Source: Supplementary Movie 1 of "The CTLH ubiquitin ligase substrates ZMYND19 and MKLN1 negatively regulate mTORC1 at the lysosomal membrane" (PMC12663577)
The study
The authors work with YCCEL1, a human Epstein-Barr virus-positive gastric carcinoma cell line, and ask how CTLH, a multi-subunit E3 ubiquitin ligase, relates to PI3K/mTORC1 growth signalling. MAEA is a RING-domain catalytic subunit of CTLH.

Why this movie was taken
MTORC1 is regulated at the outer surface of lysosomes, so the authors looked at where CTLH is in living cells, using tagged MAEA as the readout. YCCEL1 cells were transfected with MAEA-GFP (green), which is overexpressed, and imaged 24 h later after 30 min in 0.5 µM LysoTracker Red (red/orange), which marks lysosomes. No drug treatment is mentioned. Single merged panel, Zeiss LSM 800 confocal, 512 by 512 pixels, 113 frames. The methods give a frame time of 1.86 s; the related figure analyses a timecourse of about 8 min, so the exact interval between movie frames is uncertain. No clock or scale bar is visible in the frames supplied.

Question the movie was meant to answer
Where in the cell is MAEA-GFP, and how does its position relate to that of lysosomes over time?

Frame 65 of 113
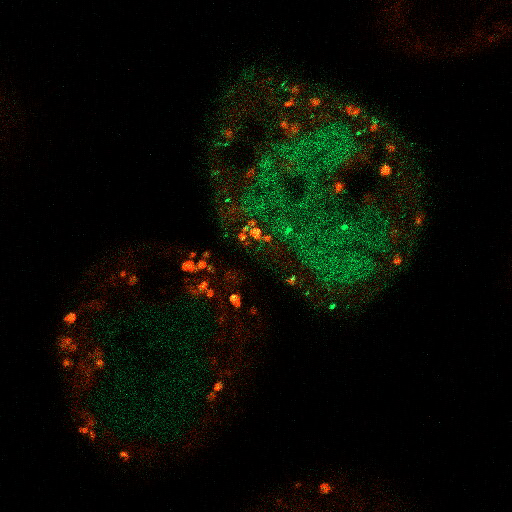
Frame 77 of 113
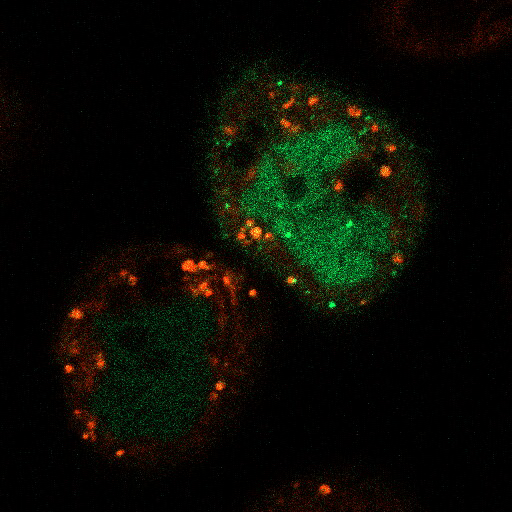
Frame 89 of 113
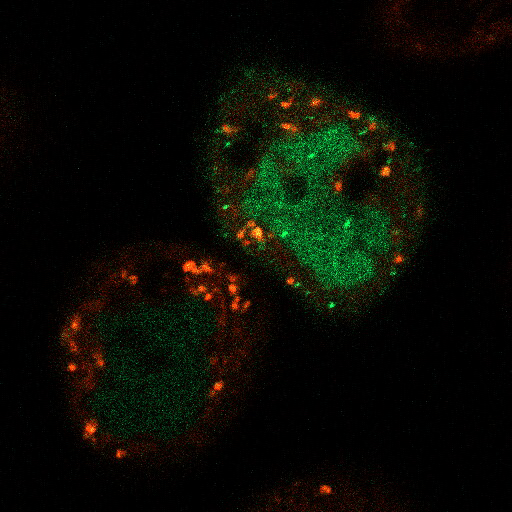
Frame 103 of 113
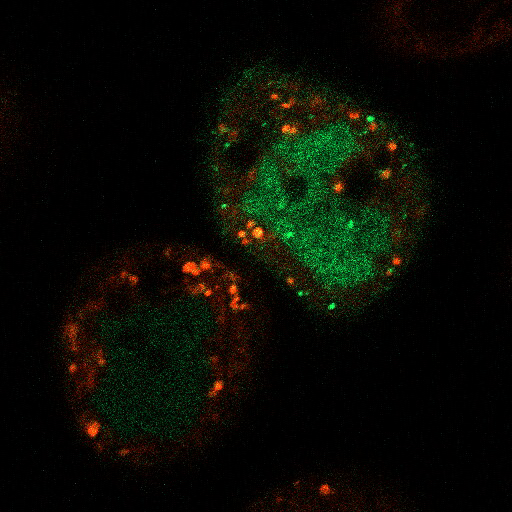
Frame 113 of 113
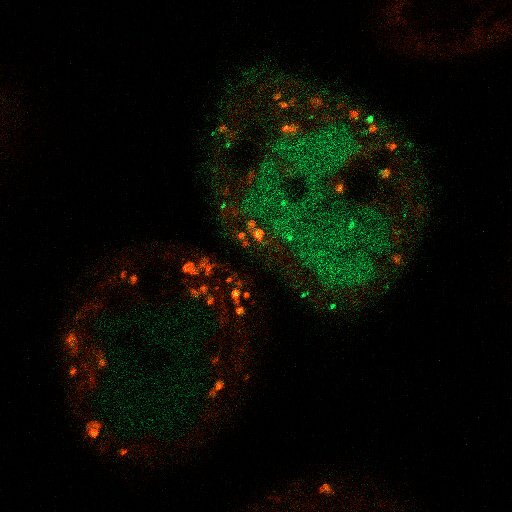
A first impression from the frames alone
One lysosome gains a MAEA punctum while its LysoTracker signal falls. Seen: for most of the movie this is among the brightest lysosomes and has no clear MAEA punctum. From about frame 89 a MAEA signal abuts it, shifts around the rim and stays. Over the same frames its LysoTracker signal drops clearly and does not recover by the end, so MAEA comes to make up much of the combined signal. Known: LysoTracker depends on lumenal acidity, and V-ATPase state and membrane damage both bear on mTORC1 at the lysosome. Inference: MAEA may arrive at a lysosome that is losing acidity or being damaged, or its arrival may accompany such a change. A partial move out of plane is the simpler explanation, but the MAEA signal stays in focus at the same site while LysoTracker falls. This is a single event.

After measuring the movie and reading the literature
MAEA spot docks as one lysosome dims
In one event, a spot of the ubiquitin-ligase subunit MAEA attaches to a lysosome just before its dye signal falls by about half, but 9 of 10 other lysosomes that gained a MAEA signal did not dim like this, dimming this strong was tied to movement, and this lysosome had been fading since the first frame.

The tests that would settle the cause (a z-stack, a membrane label, a pH or damage probe) cannot be run on this movie. What can be said rests on one event in one lysosome.

The event is real. A MAEA-GFP punctum appears 10 px above the lysosome at frame 89, touches it at 90, rolls to its left side by 93 and stays; left-flank green rises from 8±6 to 34±7. A bright punctum lay beside the upper neighbour three frames earlier, but it is faint in 87-88, so whether it is the same one is inferred. LysoTracker then falls by about half between frames 90 and 97.

Two corrections. The lysosome was already fading: clipping hides this at its centre, but flank red drops from 216 to 121 before docking. And green in this lysosome was highest in the first frames, so MAEA does not simply build up.

Does MAEA arrival go with dye loss? In this cell, 1 of 10 other lysosomes with a sustained green gain dimmed to 0.6 or less. Strong dimming was about equally frequent in windows with a gain (3.7% of 136) and without (3.0% of 1326). That does not support the first reader's link, although the numbers are too small to exclude a rare one. Two cases lean its way, the upper neighbour and (275,234), but both also moved.

Movement is the better predictor. In other high-expresser tracks, dimming this strong occurs in 0 of 655 windows with under 1.5 px displacement and in 8.3% of 337 windows at 2.5-4.5 px. The target slid about 3 px exactly during its step, and its outline narrowed on one axis. I therefore prefer partial exit from the focal plane, at about 60%.

Several measurements go against that. Before frame 89 the same lysosome moved without matching changes in red (correlation of changes -0.01). Red did not recover when it drifted back. The spot does not blur, MAEA stays in view, and the nearest neighbours do not dim in that window. A real local loss of dye unrelated to MAEA remains a serious rival, at about 28%. Contact comes one frame before the steep step, but a shallower fall had started by frame 86, so order does not establish cause.

The paper already shows the event. Fig. 4b ROI #1 includes this lysosome: bare at 06:39, capped with MAEA at 07:24-07:29, dim and oblong with MAEA at 09:09. The text reports puncta that 'dynamically abutted' lysosomes and does not mention dimming. Another ligase, RNF115, gathers beside experimentally damaged lysosomes, so the idea is reasonable, but this movie does not support it for MAEA.

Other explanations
1. Real local loss of dye or acidity (leak, deacidification, photodamage, fusion or content change) unrelated to MAEA; about 28%. For: amplitude falls without broadening and does not recover; the slow decline since frame 1 is also seen in some other high-expresser lysosomes, while a bright low-expresser one at (185,265) stays flat. Against: strong dimming in other lysosomes of this cell is confined to moving ones.

2. MAEA recruited by, or causing, deacidification or damage (the first reader's inference); about 7%. For: contact precedes the steep step by one frame; the upper neighbour also dims (0.57 near frame 60) after several MAEA contacts; (275,234) gains green (+27) and dims to 0.58 near frame 75, while moving 2.7 px. Against: 9 of 10 other lysosomes with a sustained green gain do not reach 0.6 in those windows. Strong dimming is about as frequent with a gain (3.7% of 136 windows) as without (3.0% of 1326). Of 14 separately flagged arrivals on 6 other lysosomes, 1 was followed by a red ratio of 0.65 or less, though that measure is blunted by clipping. Most of the target's loss precedes docking, as does a shallow fall over frames 86-90. These counts are small and do not exclude a rare link.

3. Whole-field bleaching or focus drift; about 4% for the step. Low-expresser mean red stays 18.4-19.1; at frame 92, most other tracks keep 0.8 or more of their flank red.

4. Saturation or display artefact; about 1% for the step, which is present in unsaturated pixels. Clipping did hide the earlier decline.

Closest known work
PMC12663577 (source, opened): the nearest. Same event visible in Fig. 4b; reports transient abutting only. What is left as new is the unremarked dimming of one lysosome, which I do not find linked to MAEA.

PMC11092817 (its preprint, opened): same wording and imaging experiment.

PMC13358411 (RNF115, opened): a soluble ubiquitin ligase moves into puncta beside Gal3-positive lysosomes after LLOMe. Same: ligase puncta at the lysosome edge. Differs: induced damage, a damage marker, another ligase.

PMC12865045 (ATG8 E3-like ligases sensing lysosomal damage; not opened, abstract only): recruitment coupled to proton-sensitive V-ATPase; not CTLH.

PMC12687426 (CTLH review, opened by keyword): no lysosome-acidity link in the passages returned.

Searches in checks showed no paper linking CTLH to lysosome damage or deacidification; the search covers titles and abstracts only.

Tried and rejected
Duplicate or spliced frames: differences vary smoothly, 7.4 to 6.9. Whole-cell drift: about 2 px or less. The first spot search used wrong coordinates (bottom list) and was discarded. Dye-to-green colour mixing: subtracted with the low-expresser slope 0.355. Maximum rim green is confounded by early core green, so sector means were used.

Withdrawn after re-checking: the -0.87 correlation of red with y before frame 88 (shared trend; -0.01 on changes), and my earlier statement that the first reader's refutation criterion was met. The comparators that dimmed without a MAEA gain were not adjacent: the nearest neighbours (399,147), (403,264) and (342,183) did not dim in that window (1.48, 1.05, 1.03). The 4 low-expresser drops moved 7.9-11 px, so they are imperfect matches for a 3.3 px move.

Positive control: the drop measure finds the target (0.62) and visible drops such as (68,349) at 0.32.

